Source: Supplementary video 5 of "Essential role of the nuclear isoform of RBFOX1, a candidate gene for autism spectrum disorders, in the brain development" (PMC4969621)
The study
The authors introduce plasmids into cells lining the ventricles of embryonic mouse brains by in utero electroporation, to knock down the splicing factor Rbfox1-iso1, and examine what it does in developing cortical neurons.

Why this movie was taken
To follow the nucleus and centrosome in a living neuron within the cortical plate. This is a control neuron (RNAi vector against luciferase), for comparison with a knockdown neuron filmed separately. In the matching fixed-tissue experiment, EGFP fills the cell and PACKmKO1 marks the centrosome; the colours in the live movie are not explained. Yellow arrowhead: centrosome; white arrowhead: nucleus. Single tall, narrow panel of a cultured coronal brain slice, 36 frames. The general method is confocal imaging every 8 to 15 min for up to 24 h, about 10 focal planes (~50 µm) merged; the exact interval, scale and orientation of this movie are not given.

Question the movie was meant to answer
How do the positions of the nucleus and centrosome, and the distance between them, behave over time in a control neuron?

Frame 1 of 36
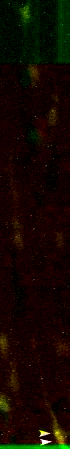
The marked cell is a young excitatory neuron, probably climbing through the cortical plate by locomotion. In this mode, known from other work, a neuron follows radial glial fibres toward the pia behind a leading process. The centrosome moves first, into the base of that process. The nucleus then follows in a jump, pulled by dynein and Lis1 along microtubules linking it to the centrosome and helped by actomyosin contraction behind it. The gap between the two should therefore widen and close with each cycle. The study asks whether Rbfox1-iso1, which regulates splicing in the nucleus, is needed for this coupling. This neuron carries only the luciferase RNAi control, so it should show the normal rhythm.

At the start the neuron is already polarised: its soma tapers into a single slender leading process. The centrosome, a bright spot at the base of that process, sits just ahead of the nucleus, so the two begin close together. That fits a cell between jumps, though one frame cannot show whether it is moving. Several fainter labelled neurons are elongated along roughly the same axis, which is probably radial, with the leading process presumably pointing toward the pia.

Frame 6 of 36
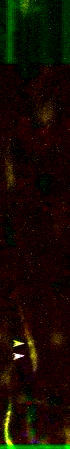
The neuron is locomoting, and its nucleus and centrosome advance as a coupled pair. Over five intervals both travel many times their own separation in the direction of the leading process, with the centrosome always in front. The gap widens, closes, widens, closes and widens again: the centrosome gains ground first, then the nucleus catches up. The nucleus nevertheless moves in every interval, so at this sampling it shows uneven strides rather than clear stops, and faster cycles could be missed.

The soma stretches as the gap opens and now tapers into a short trailing end, while the thin process keeps leading. This fits dynein pulling the nucleus toward the centrosome with actomyosin contraction at the rear, though neither force is visible here.

Another neuron ahead also advances the same way while one nearby soma barely shifts, so this is migration rather than slice drift. That supports the presumed radial, pia-directed axis. A third neuron is entering behind.

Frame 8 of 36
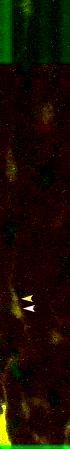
The neuron makes a long nuclear stride that partly closes the gap the centrosome had opened. In the first interval nucleus and centrosome advance almost equally and stay well separated. In the second, both travel more than twice as far, and the nucleus gains on the centrosome, cutting their separation by about a fifth. The nucleus therefore catches up while the centrosome is still advancing, not while it waits ahead.

The soma changes from a long spindle to a shorter, fuller body with a thin trailing tail, as expected when the nucleus and rear cytoplasm are drawn forward. Dynein pulling on perinuclear microtubules, with actomyosin contraction behind, probably drives this, but neither is labelled. The leading process stays extended ahead, keeping the path set.

The nearby stationary soma holds its place and the neuron ahead advances only slightly, so the burst belongs to this cell. The brightly labelled neuron behind is also pushing its leading process and soma forward.

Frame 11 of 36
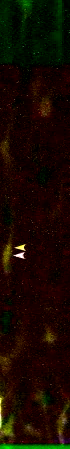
The neuron completes one clear two-stroke cycle, with the centrosome leading and the nucleus catching up. In the first interval the centrosome advances about four times as far as the nucleus, which nearly pauses, so their separation roughly doubles and the soma stretches into the thickened base of the leading process. Next, both leap forward, the nucleus slightly farther. In the third interval the centrosome slows while the nucleus keeps gaining, and the gap closes to slightly less than it was at the start. The near-pause qualifies the earlier impression that the nucleus only strides unevenly.

The nucleus probably lags until force builds on the microtubules linking it to the centrosome, then dynein traction and rear actomyosin contraction carry it forward. A compact rear soma during the leap fits this, but neither motor is visible.

The nearby stationary soma shifts sideways but barely along the migration axis, so drift cannot explain the advance. The neuron ahead moves mainly in the last two intervals, on its own schedule.

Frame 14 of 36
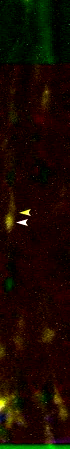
The neuron makes one large leap and then almost stops, so its locomotion does include real rests. In the first interval nucleus and centrosome advance together by several times their separation, the centrosome slightly farther, and the gap widens by about a third. Both then slow sharply, the nucleus closing only a little of that gap, and in the last interval neither moves appreciably. The cell therefore rests with the centrosome still clearly ahead, which weakens my opening idea that closeness marks the pause between jumps.

The soma shortens and its trailing tail withdraws as the cell stops, while a thin leading process remains extended. The rear has probably been drawn in by actomyosin, and the pause may allow adhesions and microtubules to reset before the next pull, but none of these is labelled.

The stationary soma behind holds its place throughout, while the neuron farthest ahead keeps advancing during the pause, so the rest belongs to this cell rather than to the whole slice.

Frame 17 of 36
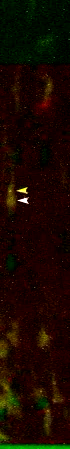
The neuron leaves its rest and runs through a full two-stroke cycle, this time in textbook order. The centrosome restarts first, advancing almost twice as far as the nucleus and widening the gap by about a third. The nucleus then makes the big leap, covering over four times its previous step, and the gap shrinks to less than half. Finally the nucleus nearly stops while the centrosome moves on, restoring the separation seen at rest. Closest approach here marks the end of a nuclear leap and is seen in only one sampled frame.

Before the leap, the leading process thickens just ahead of the compact soma, around the marked centrosome, resembling the dilation that receives the centrosome in other locomoting cortical neurons (PMC5532600). The soma then lengthens into it, and little remains behind by the end. Signal at the old soma position mid-leap may be trailing cytoplasm or residue from the previous frame. Dynein traction and rear actomyosin probably drive the leap, unseen here.

The slow somata well behind gain no ground, so drift cannot explain the advance.

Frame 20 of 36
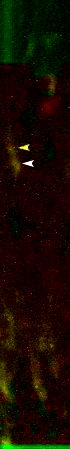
The neuron runs through another two-stroke cycle, but without a rest: the nucleus slows between strokes yet never stops. First the whole cell surges, the centrosome advancing about a quarter farther than the nucleus, and the gap widens by roughly 40%. The nucleus then outpaces the slowing centrosome and cuts the gap by about a third. Finally the centrosome pulls ahead again, moving about twice as far as the nucleus, and leaves the widest separation of this interval. Their strokes overlap, so coupling seems to allow a stretch that is repeatedly corrected.

The soma lengthens into a spindle in the surge, then becomes shorter as the nucleus catches up, with a thin tail that is largely withdrawn by the end. Rear contraction probably helps here, alongside dynein traction on the nucleus, but neither is labelled. The cell now tilts slightly along its leading process, perhaps following a bend in its path.

A soma well behind stays put while a brighter neuron below it advances, so this is still individual migration.

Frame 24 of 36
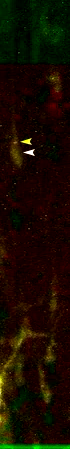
The neuron slows sharply, and its two strokes now separate in time. At first both organelles hold nearly still, with the gap wide. The marked nucleus then catches up in one step while the centrosome stays put, cutting the gap to about a quarter, and both rest. Finally the centrosome alone advances into the leading process, reopening about two-thirds of the original gap. The close approach lasts a whole interval here, longer than in the previous cycle.

The nuclear step is less certain than its arrowhead suggests: the soma's rear shifts only slightly during that jump, so part of it may reflect where the nucleus was marked, or a nucleus moving within the soma. The rear does draw in by the end, leaving a shorter, fuller soma, probably through actomyosin contraction.

The neuron farthest ahead has also nearly stopped, so both may be nearing their destination, although this could be another pause. A neuron well behind keeps advancing, so the slice still supports migration. Farther back, a brightly labelled process comes clearly into view in the last interval.

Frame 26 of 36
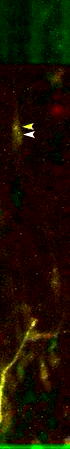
The neuron ends its slowdown with another two-stroke cycle, so the earlier stall was a pause rather than arrival at its destination. The centrosome moves first, advancing about twice as far as the nucleus, though both steps are small, and widens the gap by roughly a sixth. After this step a distinct bright spot sits where the soma narrows into the leading process, level with the centrosome arrowhead, which supports the marked position. Then the nucleus leaps about eight times its previous step while the centrosome makes a shorter advance, cutting the gap by about 40%.

The soma's rear moves forward with this leap, making it firmer evidence of nuclear translocation than the last one. The soma now fills what had been the narrow base of the leading process, with the centrosome inside its broad front and only a faint tail behind. Dynein traction and rear actomyosin contraction probably combine here, unseen. Several bright puncta in the soma make the centrosome's final position less certain.

The neuron farthest ahead stays almost still, perhaps settling, while one well behind keeps advancing.

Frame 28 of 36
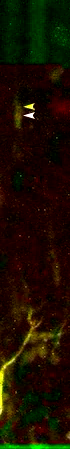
The neuron picks up speed and its two organelles swap roles. The nucleus first finishes its catch-up, advancing about 40% farther than the centrosome and cutting the gap by nearly a third. The centrosome then surges more than twice as far as in its previous step. The nucleus follows with its own larger step but falls short, so the gap reopens to slightly more than at the start. A new centrosome stroke thus begins without a rest.

The soma's rear advances with both steps and ends blunt, so the whole cell body is translocating into the leading process, probably with actomyosin squeezing the rear as dynein pulls the nucleus. No centrosomal spot stands out at the end, so the exact gap rests on the arrowhead.

The neuron farthest ahead creeps forward only slightly. Well behind, the bright process first extends its tip and then appears forked, perhaps exploring alternative paths, although overlapping cells could mimic a branch.

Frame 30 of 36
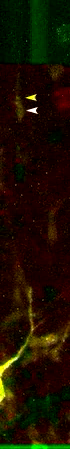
The neuron moves as a rigid pair, then begins a new centrosome stroke. In the first interval, centrosome and nucleus advance equally and the gap holds. In the second, the centrosome repeats that step while the nucleus almost stops, widening the gap by nearly half. The soma's front narrows around the centrosome, a thin leading process shows ahead, and the rear draws in even as the nucleus lags. Rear contraction may therefore precede the next nuclear leap, though the steps are small and the cell is faint.

The neuron farthest ahead barely moves. A neuron midway back shows two swellings along its length, then a single compact soma farther forward, resembling translocation into a dilation.

The bright neuron's fork persists at one point, which favours true branching over overlap. One branch straightens and lengthens while the other stays thin, so the cell is probably selecting a path. Its soma shortens and thickens as the rear moves up, while the fork stays nearly fixed, arguing against whole-slice drift.

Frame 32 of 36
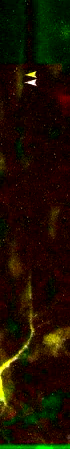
The neuron completes its pending nuclear stroke and then leaps as a unit. In the first interval the centrosome holds still while the nucleus catches up, cutting the gap to about 40%, and the soma rounds up behind a clear leading process. In the second, both surge several times the remaining gap. The centrosome goes slightly farther and partly reopens the gap. The wide separation at the end of the last interval was therefore followed by a nuclear catch-up, as the two-stroke model predicts.

The soma's rear moves only modestly in the catch-up but keeps pace with the nucleus in the leap, so the second step is firmer evidence of whole-body translocation. Dynein traction and rear actomyosin contraction probably contribute, unseen. The neuron now nears a straight border where the recorded channels change; this border belongs to the image, not the tissue, so it says nothing about where the cortex ends.

The bright neuron's fork stays nearly fixed while its main branch extends and the side branch remains thin, supporting path selection and excluding drift as the cause of the leap.

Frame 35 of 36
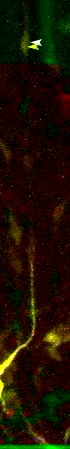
The nucleus completes a full catch-up and ends marked slightly ahead of the centrosome, the first reversal of their order noted in this neuron. Initially the nucleus advances about 40% farther than the centrosome and narrows the gap. The centrosome then surges, more than doubling the separation, and the soma stretches. Finally the nucleus leaps over four times as far as the centrosome and passes it. The soma's rear follows and the body becomes compact, supporting real translocation. A true overshoot would mean that pull toward the centrosome is not the only force. Rear actomyosin may push, and in cerebellar granule neurons kinesin-1 cooperates with dynein to carry the nucleus forward (PMC11310688). No single distinct centrosomal spot confirms the crossing, however.

The neuron continues across the straight image border behind a long leading process.

The bright neuron extends its main process as its base thickens, and the thin side branch at its fork is no longer evident, supporting path selection. A nearby soma stays put, arguing against drift.

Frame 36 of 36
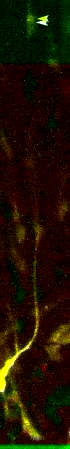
The neuron ends the movie with another whole-cell leap, and the centrosome regains the lead. Nucleus and centrosome both advance many times their separation, the centrosome roughly a third farther, so the reversal of order lasts only one sampled frame. The soma is faint, but a small bright spot in its front half lies level with the centrosome arrowhead and supports that position. The nucleus is marked so close behind that the crossing and its undoing still rest on the arrowheads. The nucleus can probably overshoot when rear contraction adds to dynein traction, before the centrosome moves back into the leading process.

Over the movie, this control neuron's gap repeatedly opens and closes without lasting separation, the coupling against which the knockdown can be judged.

The bright neuron's main process reaches much farther forward. A thin side process now stands out nearer its soma, on the side opposite the earlier fork, so it is not that branch returning; it may be a new branch or another cell's process. The soma looks fuller, partly because the tissue shifts sideways and exposes more of it. That shift is small along the migration axis and cannot explain the leap. Another spindle-shaped neuron moves in behind.

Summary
This control neuron migrates through the cortical plate by locomotion. Its leading process stays ahead, the centrosome usually advances into the base of that process, and the nucleus follows. Other work attributes nuclear pulling to dynein and Lis1 on microtubules, with actomyosin contraction behind (PMC5532600, PMC7362644). None of these is labelled here.

Frame intervals are not given; at the general 8 to 15 min, the movie would span roughly 5 to 9 h. The neuron covers nearly half its ground by frame 11, including a near-pause of the nucleus between frames 8 and 9. It leaps and rests around frames 11–14, runs through further cycles in frames 14–20, and slows at 20–24. It resumes after 24 and makes large leaps in 31–36. Its soma lengthens as the gap opens and often shortens as the nucleus catches up. Neighbours move on their own schedules, so slice drift cannot explain the advance. The presumed pia-directed orientation remains unconfirmed.

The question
In this neuron, nucleus and centrosome travel about 40 times their typical separation while that separation repeatedly widens and closes. The centrosome leads in every frame but one, and the nucleus catches up (frames 9–11, 15–16, 25–26, 30–31), although both often move in the same interval. The gap peaks at about twice its typical value (frames 2 and 9), falls to half or less at the closest approaches, and never stays wide for more than two sampled frames.

The knockdown neuron filmed for comparison looks different. Its gap is typically about 1.6 times as wide and stays wide for the 17 frames before its last, while it covers roughly a quarter to a third of the distance, if both movies share scale and interval. This fits weaker coupling of nucleus to centrosome without Rbfox1-iso1.

The movie answers the question clearly in pattern but only partly in numbers. Positions depend on arrowheads, the centrosomal spot is often indistinct, and scale and interval are missing. One cell per condition cannot define the control range or prove what Rbfox1-iso1 does.

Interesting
1. The nucleus is marked ahead of the centrosome in frame 35. Forces besides pulling toward the centrosome, such as rear contraction or kinesin-1 (which helps move the nucleus in cerebellar granule neurons, PMC11310688), could drive an overshoot. Confidence is low, because no single distinct centrosome confirms it. Faster three-dimensional imaging of nuclear and centrosomal markers, with myosin II, kinesin-1 or dynein inhibition, would test it.

2. The strokes vary: the nucleus catches up with a still centrosome (30–31) or while both advance (15–16). Coupling may therefore act continuously rather than as a strict alternation. Confidence is moderate, because sparse sampling can blur separate steps. Minute-scale tracking of many cells would decide.

3. A bright neighbour may remodel its leading process. Its process forks by frame 28; one branch lengthens into the main process while the thin one fades by frame 35. The thin side process in frame 36 arises nearer the soma and on the opposite side. It could be a new branch exploring another path, or another cell's process. Confidence is low. Sparse membrane labelling with radial glia marked would show continuity and any switch of guiding fibre.

